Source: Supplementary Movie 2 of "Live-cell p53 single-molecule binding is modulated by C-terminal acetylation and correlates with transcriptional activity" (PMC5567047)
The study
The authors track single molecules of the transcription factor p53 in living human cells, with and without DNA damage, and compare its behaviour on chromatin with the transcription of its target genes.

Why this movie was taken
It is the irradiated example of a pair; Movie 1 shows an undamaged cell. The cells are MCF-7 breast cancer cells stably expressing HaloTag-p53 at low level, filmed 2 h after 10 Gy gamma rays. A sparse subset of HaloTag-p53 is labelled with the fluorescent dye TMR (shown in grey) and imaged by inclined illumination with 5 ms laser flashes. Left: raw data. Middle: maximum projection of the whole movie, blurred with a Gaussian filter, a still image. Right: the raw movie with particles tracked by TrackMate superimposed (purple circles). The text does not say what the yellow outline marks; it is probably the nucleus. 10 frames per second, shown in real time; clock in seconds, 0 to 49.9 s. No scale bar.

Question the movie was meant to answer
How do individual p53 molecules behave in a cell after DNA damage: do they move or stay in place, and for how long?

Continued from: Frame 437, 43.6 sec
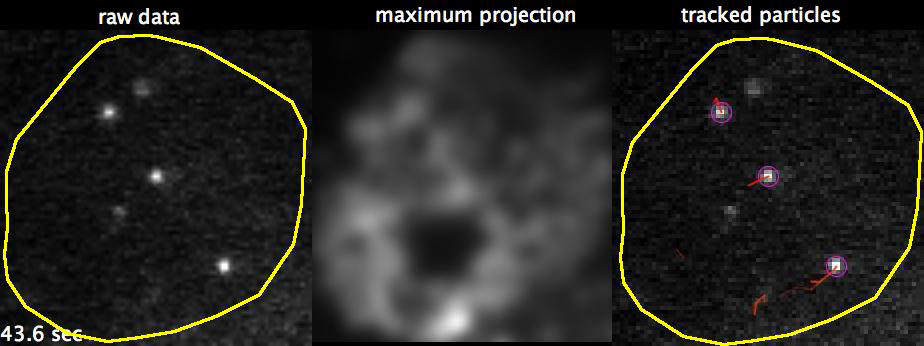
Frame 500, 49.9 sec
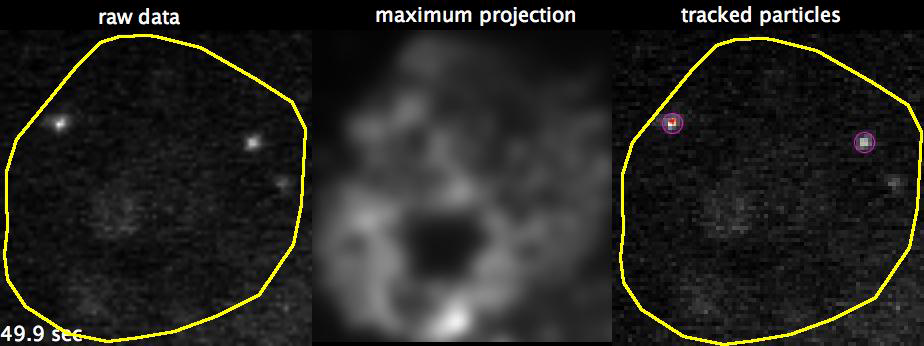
P53 ends the movie as it spent most of it, exchanging rapidly, with one molecule probably pausing on chromatin. The three sharp molecules at 43.6 s have left their sites by 44.6 s, and by 45.7 s only blurred p53 remains, mainly on the right. Sharp newcomers from 46.2 s suggest entry from other depths, though a small focal shift is possible.

Near the upper-left nuclear edge, faint p53 present from about 46.2 s is followed by a bright spot that keeps one place from 47.3 to 49.0 s with a tight track. This fits about 1.7 s of binding. It then shifts toward the edge over about 0.4 s without disappearing and holds there to 49.9 s, so p53 probably moved to a neighbouring site and rebound. The lower-right pair at 48.8 s is gone by then.

Overall, two sharp contacts of about 8 s and one of about 4 s stand out among many briefer ones, and two faint, out-of-focus p53 signals stayed for 13 s or more. Bleaching and focus loss limit these dwell times, and judging the effect of damage needs undamaged cells and many molecules.

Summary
P53 finds its target genes by alternating between diffusion and contact with chromatin, and that alternation filled this movie. MCF-7 cells accumulate p53 after irradiation because damage kinases free it from MDM2, but the sparse label cannot show this rise. Most labelled p53 turned over within about a second, sharpening, hopping, blurring or disappearing. Against this background, one molecule near the nuclear centre settled at about 0.7 s and stayed through 8.5 s. A left-edge molecule held its site from 8.9 to 17.3 s, and a second central one from 12.2 to 15.7 s with a brief excursion at 14.7 s. Two fainter, mostly untracked signals stayed even longer: one right of centre from the start to 15.4 s, and one near the lower edge from 22.8 to 36.3 s. Sharp p53 mostly exchanged after 17.4 s, with the focal plane nearly empty at 20.8 s and refilled from 21.1 s. One molecule then held near the upper-left edge from 37.0 to about 41.4 s, and p53 lingered there again from 46.2 s. Sharp spots became about half as common by the end, probably through bleaching of the labelled pool.

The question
The movie answers partly. In this irradiated cell most p53 molecules move or stay only briefly, while a minority hold one place for seconds. The best evidence is the two bright contacts of about 8 s, supported by those at 12.2 to 15.7 s and 37.0 to 41.4 s. The two faint signals, each ending in a single step, suggest out-of-focus binding for 13 s or more. These are visible dwells: bleaching and focus loss can shorten them, and unseen replacement can lengthen them. In the undamaged partner movie the longest bright contact lasts about 4 s. That agrees with longer binding after damage, but one pair of cells cannot establish it. In another study of many cells, the bound fraction of p53 rose after 10 Gy (PMC10575952).

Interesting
P53 returned to the upper-left nuclear edge at 21.5 to 24.0, 34.2 to 43.0 and 46.2 to 49.9 s. In the last two visits it held one place and then a neighbouring one nearer the edge. This could mean clustered binding sites or confinement that favours rebinding, but chance is possible, so my confidence is low. Mapping visits in many cells against randomised positions, with a DNA-binding mutant and labelled target loci or damage foci, would test it.

The longest-staying p53 was faint and mostly left out of the tracks, so dwell times taken from sharp tracks alone may miss the most stable contacts. I am fairly confident that these signals stayed put, less so that each was a single bound molecule. Imaging several focal planes at once would test it.

Some p53 moved slowly without settling, as at 28.1 to 30.5 s, when a lower-right molecule wandered and then apparently left focus. It may have been sliding, hopping locally or riding mobile chromatin. I am moderately sure of the slow motion but not its cause. Faster three-dimensional tracking alongside labelled chromatin could separate these.

The projection shows p53 avoiding one rounded region while appearing around its rim. I am fairly confident of the avoidance, but calling it a nucleolus is a guess. A nucleolar marker would test that, and comparing rim dwell times with elsewhere would show whether p53 is retained there.

